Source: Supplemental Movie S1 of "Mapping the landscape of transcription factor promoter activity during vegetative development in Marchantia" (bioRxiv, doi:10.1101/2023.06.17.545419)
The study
The authors fuse promoters of nearly all transcription factor genes of the liverwort Marchantia polymorpha to a fluorescent reporter, make stable transgenic lines, and map by confocal microscopy where each promoter is active in gemmae (small disc-like vegetative propagules, typically with two opposite apical notches containing stem cells) and in young plants.

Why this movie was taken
It follows one reporter, proMpERF20/LAXR, in a living gemma whose notches were removed with a laser microdissection microscope before imaging. Yellow: mVenus-N7, a nuclear-localised protein driven by the MpERF20/LAXR promoter, so it reports promoter activity. Magenta: mScarlet-Lti6b, a plasma membrane marker under the constitutive MpUBE2 promoter, outlining cells. Single panel. For live imaging, samples were mounted on agar medium in perfluorodecalin under a coverslip. The printed clock runs from 0.0 to 86.4 h; the frame interval and the delay between cutting and 0.0 h are not stated. Scale bar 100 µm.

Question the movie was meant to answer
After the notches are removed, does the activity of this promoter change, when and in which cells, and what do the remaining cells do?

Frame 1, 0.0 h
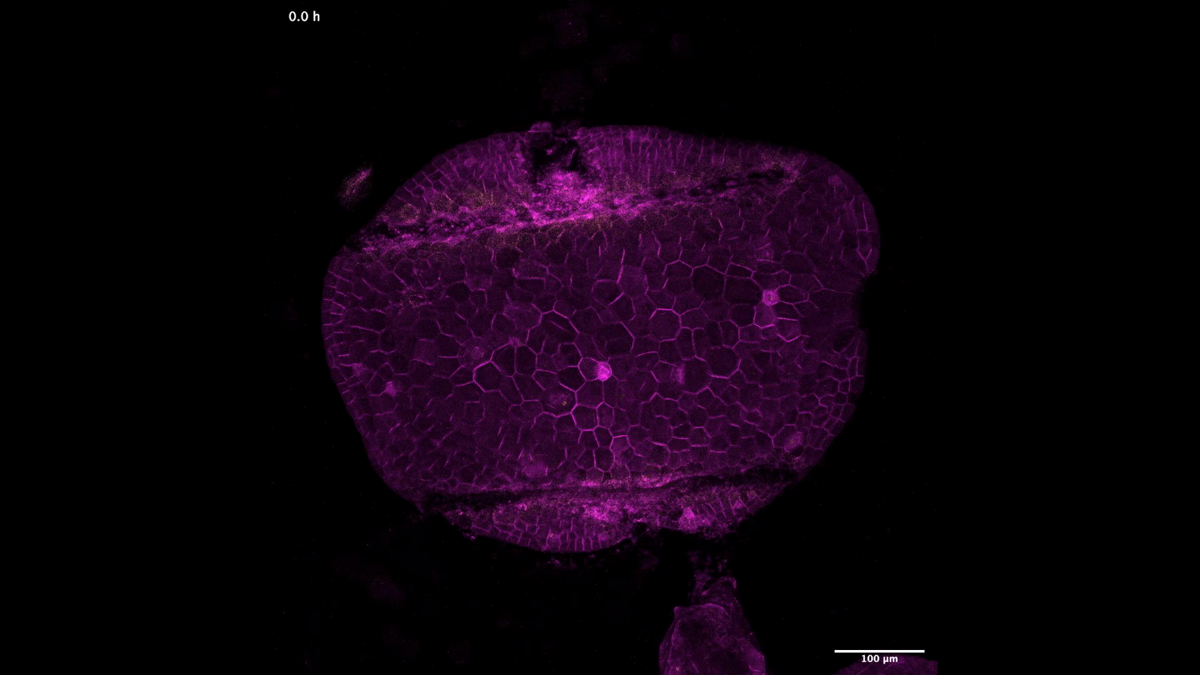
The gemma is a dormant-type propagule, a flat disc a few cells thick, and it has just been cut off from its own growth control. Normally two opposite notches hold the stem cells. In other work they make auxin and export it to the rest of the plant, where it blocks new meristems; removing them lowers auxin until new meristems form (PMC13320805). MpERF20/LAXR (LOW-AUXIN RESPONSIVE) is thought to promote reprogramming into new stem cells. The study lists its promoter as specific to the stem-cell zone, so without notches the remaining tissue should start dark.

Two laser cuts have split the disc into a broad central piece and two marginal strips, which still lie beside it. Each strip is interrupted at its outer edge, the upper by a clear burned gap and the lower by a ragged one roughly opposite, probably where the notches were destroyed. The indentation on one flank of the central piece is probably the stalk scar, which in gemmae lies about midway between the notches (PMC10952768).

Smeared Lti6b membrane along the cuts marks crushed or dead cells, whereas a few cell rows away the membranes still outline intact polygonal cells, larger in the centre and smaller toward the margin. No clear mVenus-labelled nuclei are present. The faint grainy signal beside the cuts is not nuclear, so it is probably damage autofluorescence. The promoter therefore appears off or below detection.

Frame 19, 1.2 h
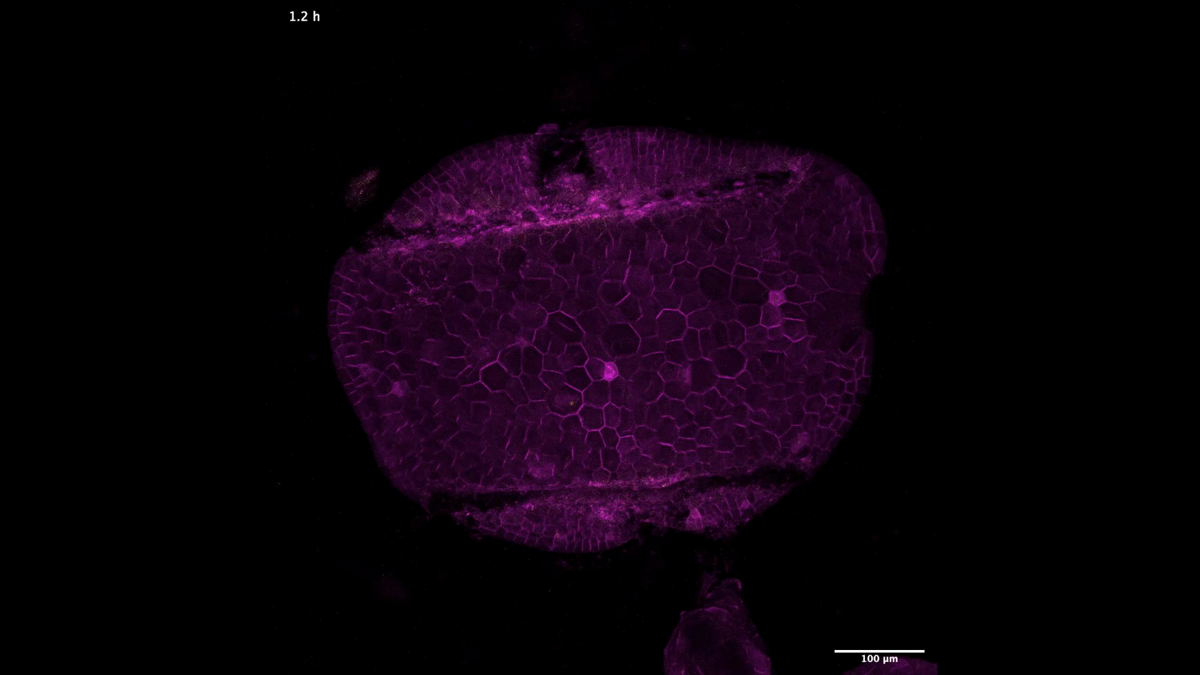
The surviving cells have not visibly responded yet. No mVenus-labelled nuclei have appeared, and the Lti6b-outlined cells of the central piece keep the same shapes and neighbours, with no new walls. This silence does not rule out early signalling. Auxin would first have to drain from the isolated tissue, and then the reporter must be transcribed, translated, folded and imported into nuclei before it can be seen, so promoter activity probably runs ahead of the signal.

The change is confined mostly to the wounds. Along the upper cut and below the burned gap, the smeared membrane signal dims, probably as dead cells lose or degrade their contents, although bleaching or a slight focus shift could contribute. The grainy signal in the mVenus channel beside the cuts also fades without ever gathering into nuclei, which strengthens the case for damage autofluorescence over promoter activity. The cuts remain open, with no sign that bordering cells are growing into them.

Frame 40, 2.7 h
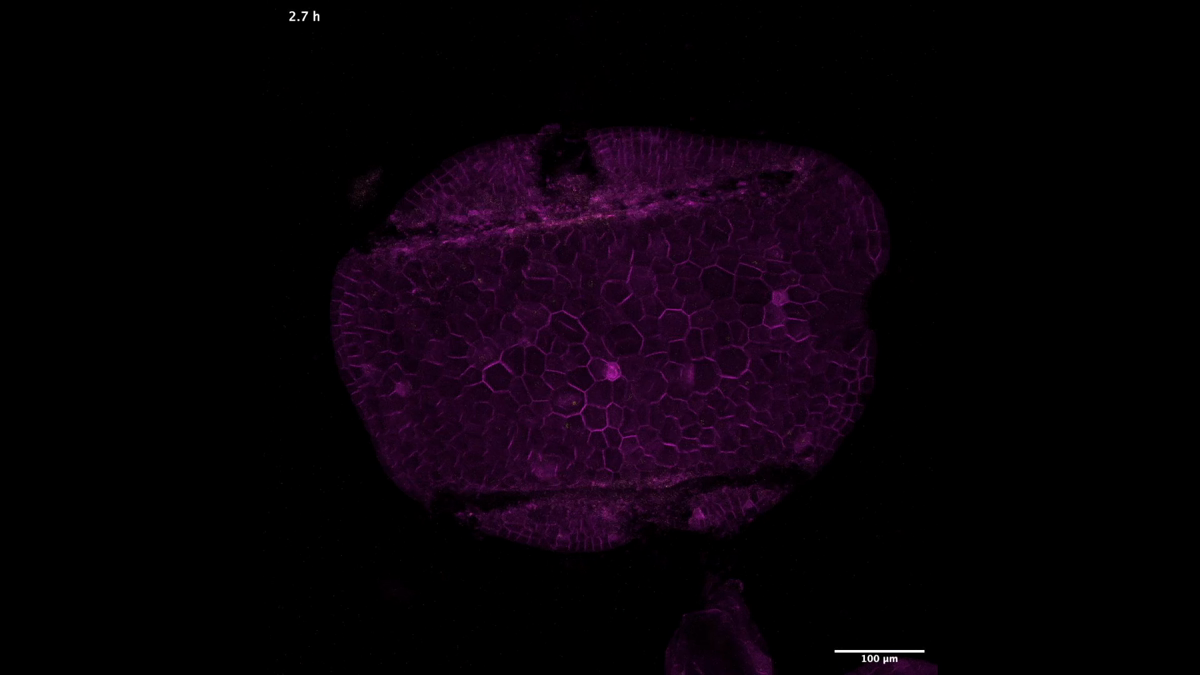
The surviving tissue is probably at the threshold of its first visible promoter response. A few faint, point-like mVenus signals now dot separate cells of the central piece, where at 1.2 h only one such speck was noticeable. They are compact and lie within cell outlines, unlike the grainy haze at the cuts, so they could be the first reporter-filled nuclei. They are still close to noise, and only persistence and brightening would confirm them. If real, their scatter away from the cuts would suit a tissue-wide cue such as falling auxin better than a purely local wound signal.

The intact cells keep their shapes and neighbours, with no new walls, so any transcriptional change comes before visible division or growth. The smeared Lti6b signal along the upper cut keeps fading gradually, consistent with breakdown of dead cells, but intact membranes also dim somewhat, so bleaching or focus probably contributes. Neither cut is closing.

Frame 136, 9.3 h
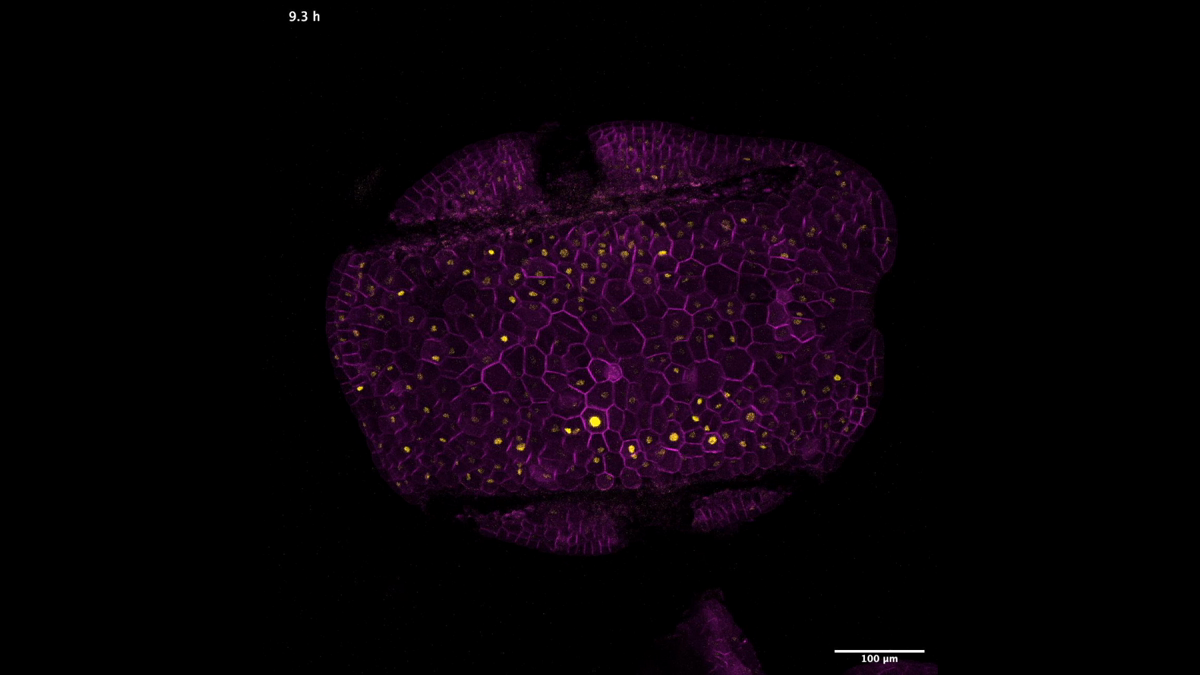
Cells throughout the central piece have now switched on the MpERF20/LAXR promoter. mVenus-labelled nuclei go from a scattered few at 3.6 h to dozens by 6 h, and most cells in some regions by 9.3 h. At least one of the faint specks from 2.7 h seems to have persisted and brightened, supporting that tentative reading.

Induction is widespread but uneven. Nuclei are denser or brighter a few rows inside the cuts, and weaker among many large central cells. Falling auxin could explain this breadth, with wound cues perhaps adding to it. One large cell toward the lower cut rises from faint to very bright within about two hours, so cells also differ in competence or cell type. The upper strip responds later and weakly; the lower shows no clear nuclei, perhaps from damage or retained auxin.

No division is evident, so promoter activation precedes visible regrowth. The piece widens slightly and cells beside the lower cut look rounder, possibly early turgor-driven expansion.

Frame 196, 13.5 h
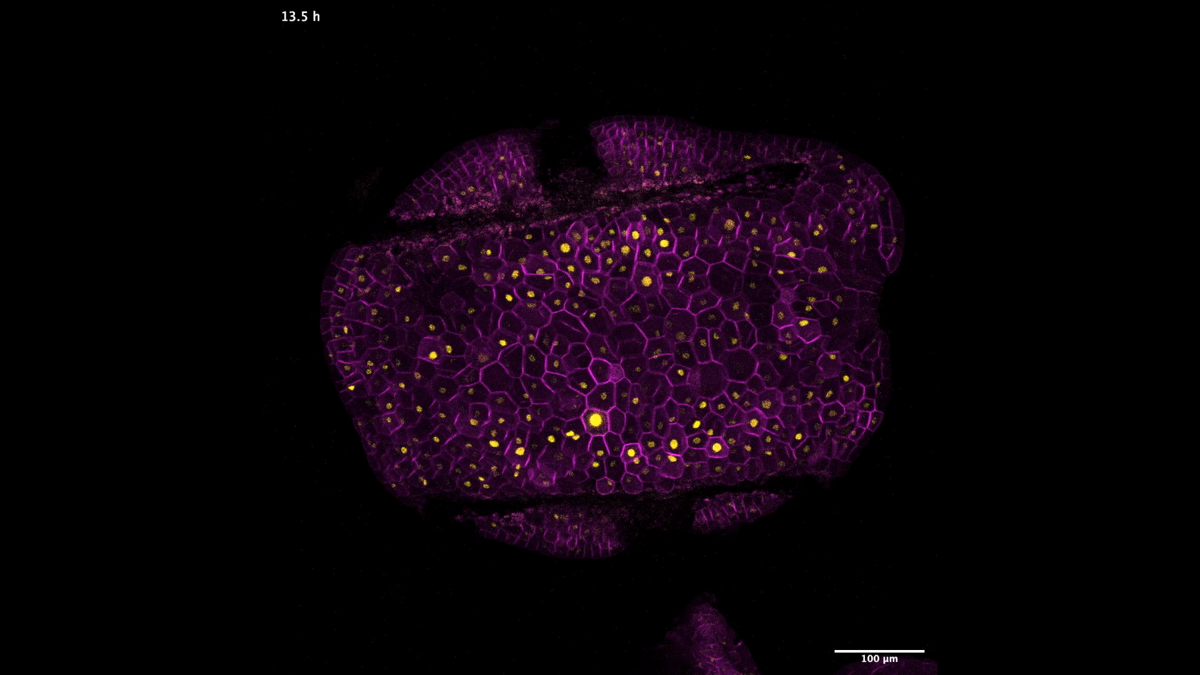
The cells are now turning a broad response into a graded one. Most nuclei carry mVenus-N7, so the main change is how much each accumulates. Cells a few rows inside the lower cut were already bright. A cluster facing the upper cut now catches up, with one nucleus leading by about 10.8 h and several strong by 12-13 h. Large central cells rise only slightly.

This pattern suggests falling auxin permits activation throughout, while wound proximity, smaller cell size or less differentiated state probably sets its strength. Because mVenus is probably stable, brightness sums past output, but the continued rise implies the promoter remains active.

The lower strip now shows a few faint nuclear-like spots, so its response may be delayed rather than absent. Many nuclei look larger and rounder, perhaps from nuclear activation or simply fuller labelling. The piece widens by only about 2%, and no new walls are clear, so reprogramming still precedes visible division.

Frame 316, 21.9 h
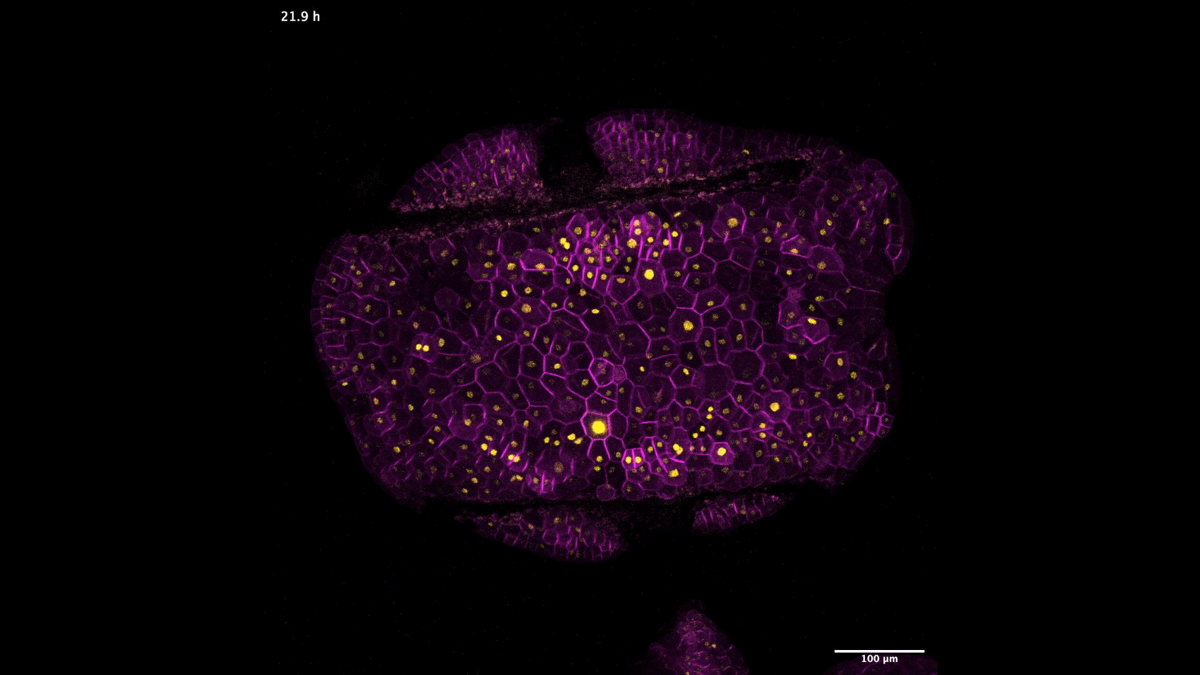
The strongly induced cells have now begun dividing, so reprogramming has moved from gene expression into the cell cycle. In the cluster facing the upper cut, one compact mVenus-labelled nucleus disperses into a diffuse cloud at 13.8 h and becomes two nuclei at 14.1 h, with a thin Lti6b-marked wall between them by 14.7 h. This is what nuclear-envelope breakdown, re-formation around each daughter and cytokinesis would look like, completed in about an hour. More clouds, pairs and walls follow, and by 17.7 h former large cells are split into narrow ones, many by walls running roughly perpendicular to the cut.

Cells inside the lower cut start only about 1.5 h later: two clouds at 15.3 h resolve into pairs by about 16 h, a new wall shows nearby by 16.5 h, and a second group divides at 17-19 h. One cell toward the flank opposite the probable stalk scar splits near 19 h. The near-synchrony of both sides suits a shared trigger. Daughters keep mVenus, partly inherited and perhaps still being made.

Most large central cells remain undivided, as does the brightest cell. Promoter activity therefore does not by itself set division timing; position or competence probably contributes. The piece widens by about 3%, so division here mainly subdivides existing cells. The marginal strips gain some weakly labelled nuclei but show no clear divisions.

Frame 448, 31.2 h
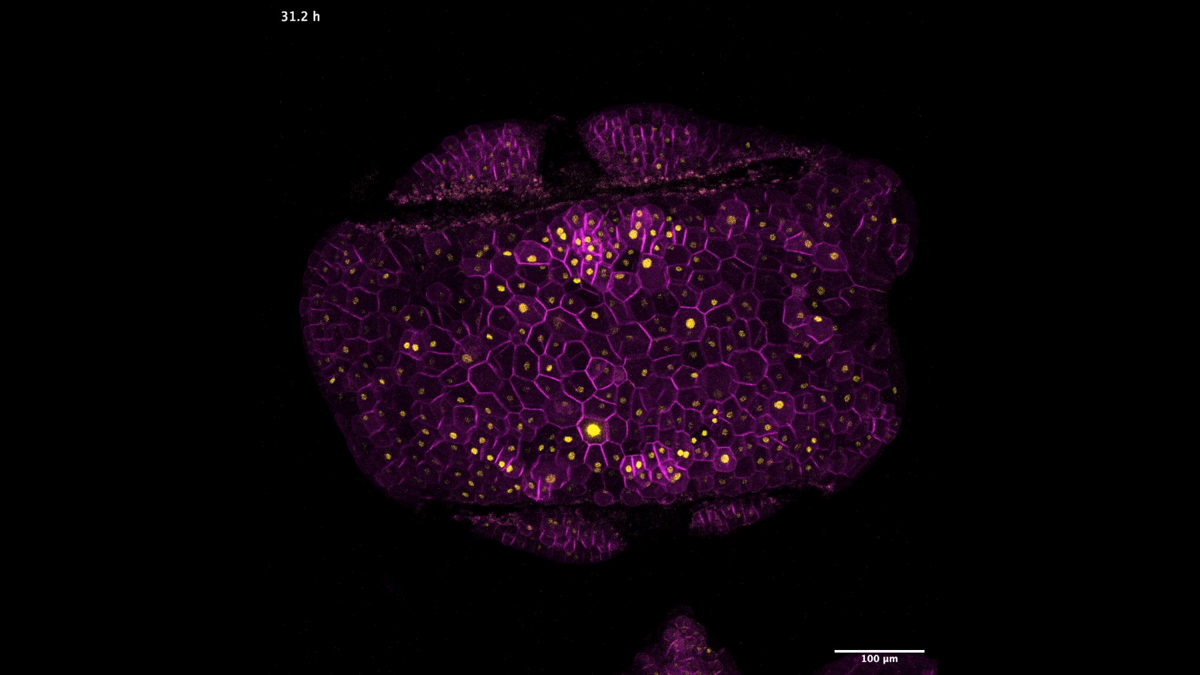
Cell proliferation is now concentrating in a small part of the reprogrammed tissue. In the cluster facing the upper cut, Lti6b-marked partitions keep accumulating, most clearly from about 26 h, on the side toward the flank opposite the probable stalk scar. By 31.2 h, this patch holds many small, closely packed cells, probably from further divisions of earlier daughters. Its membranes also look brighter, as expected when more membrane fits into the same area.

The groups inside the lower cut keep their partitions and bright nuclei but gain fewer obvious new walls. Most large central cells, including the brightest, remain undivided though still labelled. Promoter activity therefore marks far more cells than are proliferating. The dense patch could be an early stem-cell centre, but no notch has formed, so that identity is a guess. In other notchless gemmae, widespread division likewise gives way to localised patches (PMC13320805).

mVenus has mostly levelled off, with some nuclei dimming, so widespread induction may be past its steepest rise. The piece widens by another 2%, suggesting slow expansion beyond the dividing patches.

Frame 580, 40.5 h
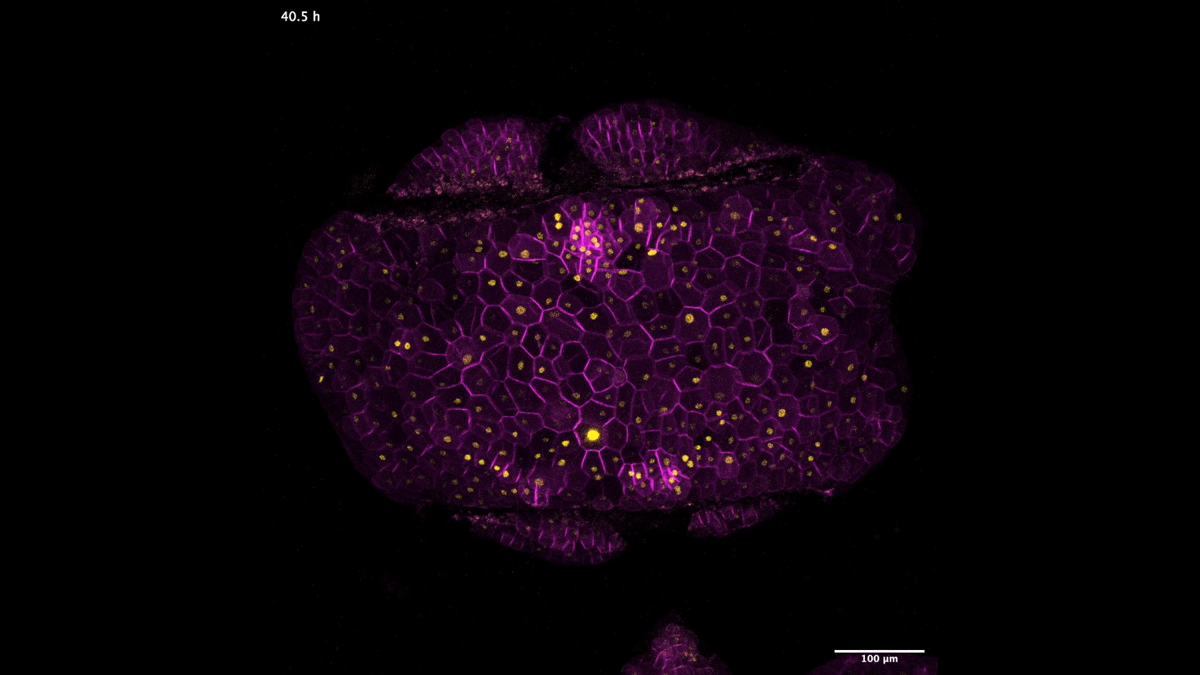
The tissue is narrowing its regenerative effort to two small centres while the wider promoter response declines. In the patch facing the upper cut, Lti6b-marked partitions crowd further into a compact knot of small cells. Hazy mVenus appears there at about 34 and 37 h, probably as nuclear envelopes open for mitosis. The group inside the lower cut resumes dividing: after about 37 h, new partitions and small cells appear on its side toward the probable stalk scar, so its earlier slowdown was a pause.

Many undivided cells lose mVenus gradually, including several formerly bright ones. Promoter output has probably fallen below reporter loss, perhaps because new centres restore auxin, although bleaching could contribute. The dense patch stays labelled despite dilution by division, suggesting continued expression there. The brightest cell remains undivided, so strong activity still does not predict division.

The piece widens by only 1-2%, mainly away from the stalk scar, and its lower edge presses closer to the severed strip. No notch has formed.

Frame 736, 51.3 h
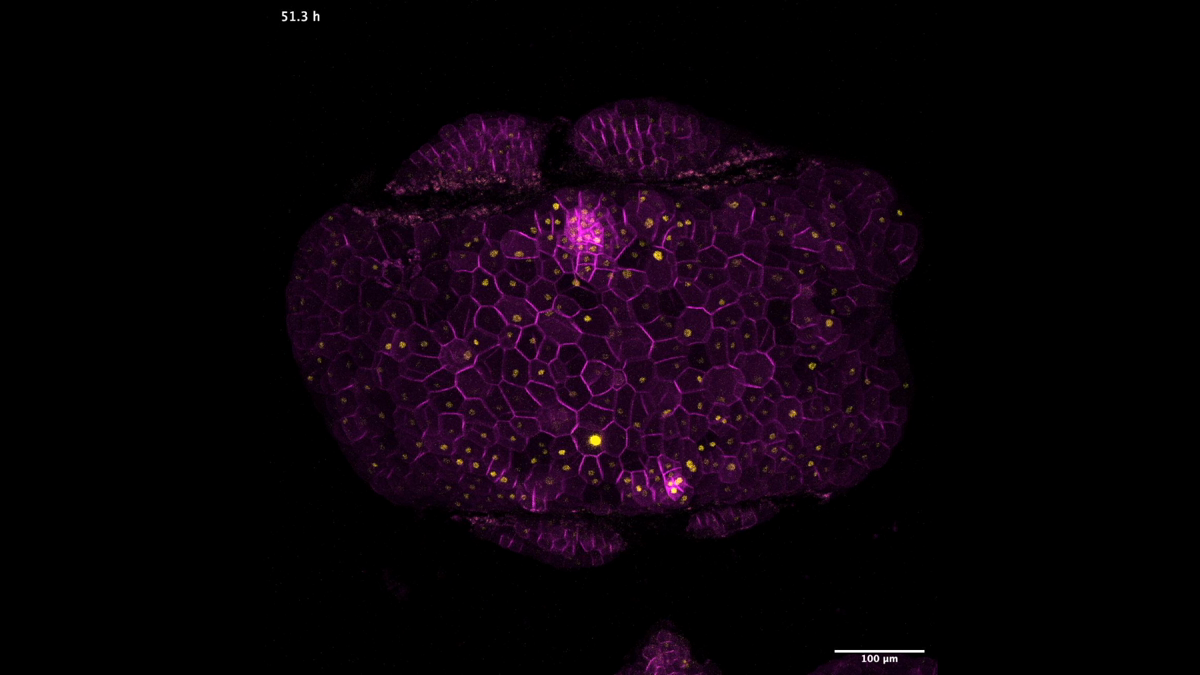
The regenerating tissue is consolidating its two proliferating centres, while most other cells leave the strongly induced state. Facing the upper cut, the patch packs into an even tighter knot of tiny cells, with brighter Lti6b and longer cells fanning out around it. The lower centre contracts to a compact cluster from about 44 h, as neighbouring groups stay coarsely partitioned. This could reflect competition, with new centres supplying auxin that restrains their neighbours, but auxin is not measured here.

Reporter loss continues across undivided cells: mid-disc nuclei typically lose about a third of their mVenus in this interval, consistent with promoter shutdown plus turnover, although bleaching may contribute. The brightest large cell fades too, by about 15%; its core is clipped at the display maximum, so its true loss could be larger. It still does not divide. The lower cluster keeps a few very bright nuclei; nuclei in the upper knot are individually weaker, perhaps through dilution or reduced expression.

Clumped Lti6b gathers at the corners of a few cells near the upper cut, toward the flank opposite the stalk scar, perhaps local membrane damage or death.

The edge above the upper knot advances slightly into the cut, suggesting local growth, while the whole piece widens only about 1%. Neither centre has formed a recognisable notch, so stem-cell identity remains inferred.

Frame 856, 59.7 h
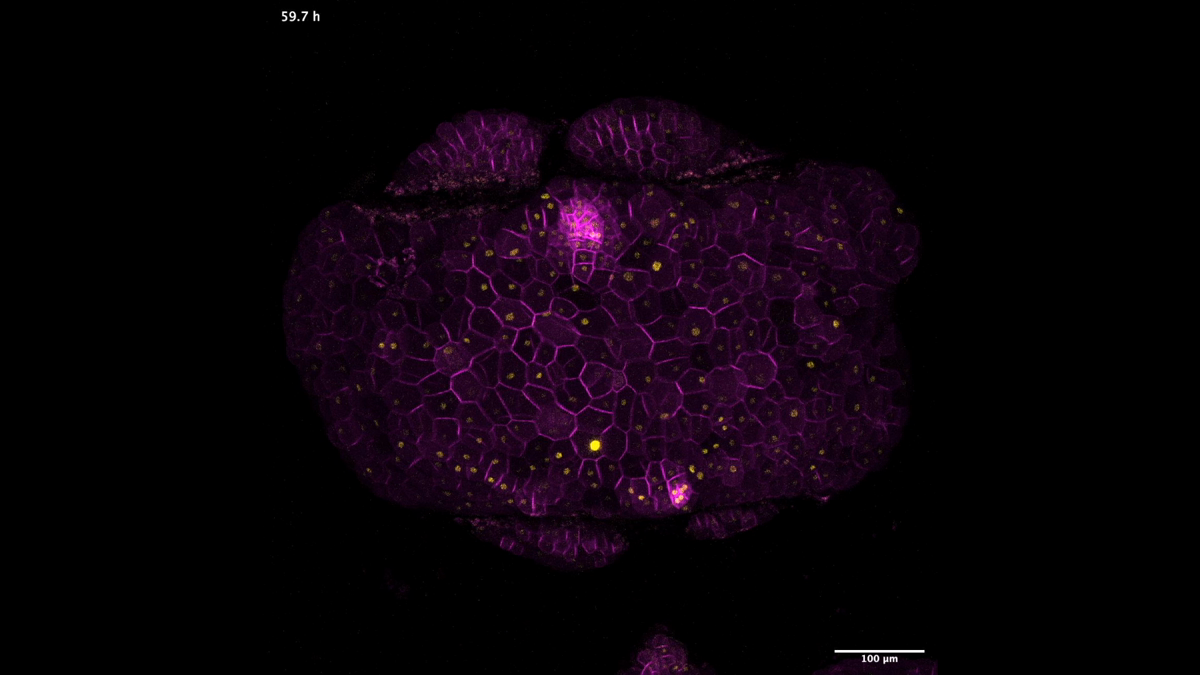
Growth is now being driven mainly from the two proliferating centres, while the tissue between them stays quiescent. The distance from the mid-disc cells to the upper knot grows by about 7% and to the lower cluster by about 6%, yet spacing among those large cells rises only about 2%. The upper knot and its edge push further into the cut. Just behind it, Lti6b-marked cross-walls stand out in a short file of cells, probably daughters left behind as the centre advances.

The lower cluster keeps dividing: its two or three bright nuclei become about four or five within a compact group. Their sustained mVenus despite division suggests continued promoter activity. Nuclei in the upper knot fade further. Restored auxin could explain this, but the promoter is reported to be active in the stem-cell zone of intact gemmae, so a maturing centre should keep some expression; dilution by division, or overlying and deeper cells, could equally weaken the signal.

Undivided cells keep losing reporter slowly; some bleaching is likely, as membranes also dim. The brightest cell also loses about a tenth of its signal, more slowly than its undivided neighbours, and does not divide. No notch is recognisable yet.

